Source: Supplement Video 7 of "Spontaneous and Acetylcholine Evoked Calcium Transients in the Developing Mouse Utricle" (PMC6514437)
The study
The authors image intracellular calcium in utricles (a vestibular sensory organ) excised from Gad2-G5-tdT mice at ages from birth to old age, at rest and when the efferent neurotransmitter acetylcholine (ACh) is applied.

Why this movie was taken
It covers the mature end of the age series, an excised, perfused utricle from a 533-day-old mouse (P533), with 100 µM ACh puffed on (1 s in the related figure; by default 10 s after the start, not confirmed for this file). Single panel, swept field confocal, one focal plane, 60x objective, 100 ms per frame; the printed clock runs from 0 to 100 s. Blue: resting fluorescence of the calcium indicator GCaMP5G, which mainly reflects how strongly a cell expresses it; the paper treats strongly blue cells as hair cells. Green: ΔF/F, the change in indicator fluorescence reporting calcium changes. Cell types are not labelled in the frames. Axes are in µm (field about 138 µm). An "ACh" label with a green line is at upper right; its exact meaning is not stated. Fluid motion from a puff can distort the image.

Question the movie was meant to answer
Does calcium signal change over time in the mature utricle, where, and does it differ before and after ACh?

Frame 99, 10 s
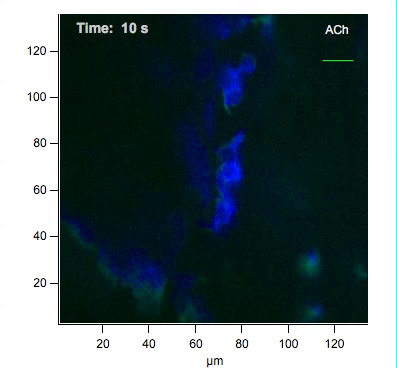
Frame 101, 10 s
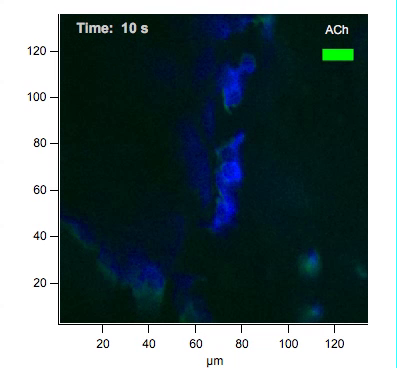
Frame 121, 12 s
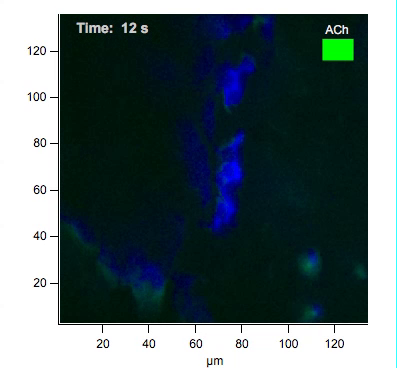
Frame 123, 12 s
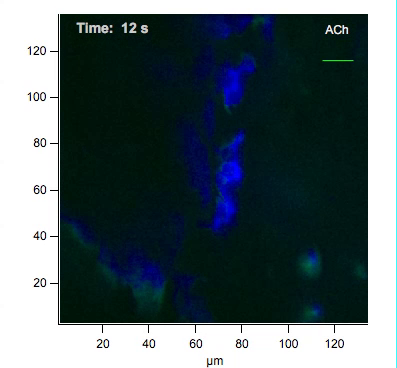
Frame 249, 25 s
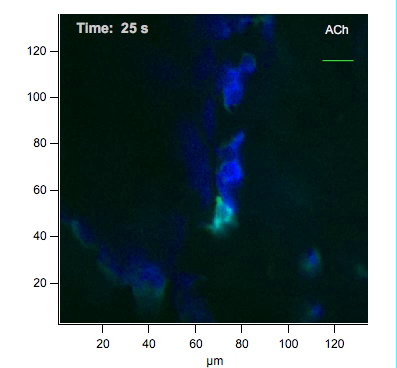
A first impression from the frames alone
Calcium transients alternate between dying near the thin process and invading the whole faint cell. Seen: the thin process or upper band lights alone near 2, 17, 28, 54 and 98 s (e.g. frames 172, 286, 542, 983). At 9, 22, 36, 61, 77 and 92 s the signal also reaches the lower end about 0.5 s later (e.g. frames 86 to 99, 770 to 775). The first six events run fail, pass, fail, pass, fail, pass, starting before the puff. Established: store release leaves a refractory period, and 2:1 block or alternans occurs when release sites recover more slowly than their trigger. Inference: the process may be a fast trigger zone and the body a slower store, which would be subcellular alternans in adult vestibular epithelium. The order is less strict later (61, 77 and 92 s all pass), and weak events could have been missed.

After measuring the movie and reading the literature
Every second calcium wave reaches the cell's end
In one faint cell (or closely joined pair) of one old mouse's balance organ, 13 calcium pulses started at one end about every 7 seconds; 7 died within about 10 µm and 6 travelled on at about 30 µm per second to fire the far end, in nearly strict alternation.

The finding rests on one structure in one movie. Whether it is one cell, what cell it is, and what causes the failures could not be tested: that needs a z-stack, longer recordings and store-blocking drugs.

A faint, branched profile at the bottom of the field has two ends that fire unequally. Its upper band, with a side process, lights 13 times in 98 s. Its lower body lights with 6 of them, each within a second. The order is fail, pass, fail, pass, fail, pass, fail, fail, pass, fail, pass, fail, pass. The first reader thought alternation loosened later, but had missed fails at 47.7, 70.3 and 84.4 s; an overlapping ring-shaped neighbour confuses the count by eye. Eleven of 12 transitions alternate (p = 0.008). That figure includes the events that suggested the pattern; the seven later ones alone give p = 0.20.

The failing flashes are not weaker: band peaks are 17.8 in fails and 16.5 in passes. In both the signal shrinks in a thin arm. In fails it stays near background beyond about 7 µm; in passes it regrows and fills the lower body. The front moves at about 30 µm/s, close to the 25 µm/s reported by the same laboratory inside neonatal supporting cells. Events start at the left of the band, not the process tip, so that part of the first interpretation is not supported.

The simplest account is slow recovery. All five later passes came at least 12.9 s after the previous pass, and five of six fails within 11.9 s. A 12 s recovery time reproduces the alternation; random passing rarely does. The 53.9 s fail, after 18.1 s, breaks the rule unless a slight lower response at 47.7 s reset recovery, which is inference. The preceding interval predicts nothing.

Two further results count against certainty. The arm dips even in passes, as a border between two cells might. And the ring neighbour fires within 2.3 s of 5 of 6 passes but 2 of 7 fails (about p = 0.10), sometimes before and sometimes after, so an influence is not excluded. ACh cannot be judged: one fail and one pass precede the puff. The five other movies opened offer no testable pairs.

The paper reports P5 refractoriness and ACh-widened transients, but no intracellular failure or alternation. Astrocytes show history-dependent process-to-soma failure, and paced heart cells show calcium alternans. What remains new is near-regular alternation in one unpaced vestibular structure.

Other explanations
1. Two touching cells (for example calyx and supporting cell), upper triggering lower with the same refractory rule: about 35-40% (separate question from the block). For: dip at 17 px; separate NMF components. Against: continuous arm, no added delay at the dip; the same lab saw no propagation between adjacent vestibular supporting cells but about 25 µm/s within cells (neonatal).
2. Random, memoryless passing: about 10%. Against: p = 0.003-0.008 on all events. For: p = 0.20 on the later seven.
3. Neighbouring ring cell influences passing: about 10-12%. For: counting all seven ring events, each is within 2.3 s of an upper event; 5 of 6 passes and 2 of 7 fails have one (Fisher two-sided about 0.10, hand-calculated). Against: in two of the five passes the ring fires after, not before; ring activity precedes or coincides with only 3 of 6 passes and 2 of 7 fails; three passes occur without it.
4. Independent lower oscillator of about 15 s: under 3%; circular shift p = 0.006, constant lag.
5. Trigger size or spacing decides: about 5%; neither separates P from F.
6. Artefact (focus, puff, compression, display): under 2% for the events. Brightness drifts: process-tip peaks fall from 21 to 7 and lower passes from 24 to 13 during the movie, without changing the classes.
7. ACh-induced: cannot be judged; one fail and one pass precede the puff.

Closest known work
Nearest: PMC11089000 (opened by keyword), hippocampal astrocytes: signals starting in processes sometimes die before the soma, depending on arousal, amplitude and activity in the previous 20 s. Same compartment failure and history dependence. Left as new: near-regular alternation, and a vestibular cell.
PMC6514437 (opened, source): refractory cells after transients at P5; no pass/fail.
PMC8455828 (opened by keyword, same lab): neonatal inner-ear supporting cells, intracellular waves about 25 µm/s, attributed to IP3-dependent release. Same speed; no alternation in abstract or passages returned.
PMC9855423 (opened by keyword): atrial calcium alternans with periphery-to-centre release and refractoriness; electrically paced heart cells at 1.6-2.5 Hz.
PMC4300085 (opened by keyword): model of abortive and propagating IP3-receptor waves; no alternation found.
PMC6312409 (opened by keyword): periodic intercellular waves in adult cochlea, about one per 10 min; different process.
PMC11649242 (abstract only): spatial threshold for astrocyte calcium surge.

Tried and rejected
Counting every upper-band flash as one source: rejected, a neighbour overlaps and adds seven events. Process tip as trigger zone: not supported, the left band leads in 11 of 13. Preceding interval or trigger amplitude as predictor: no difference. Late loosening of the alternation: rejected, three fails had been missed, though the later seven events alone are too few for significance. Search for other 2:1 pairs in this movie: 1 hit; 2 hits among 35 testable pairs in a check, the second with centres about 6 px apart in a bright cell, probably one split component, not pursued. So no second example was established. Other movies: not testable.

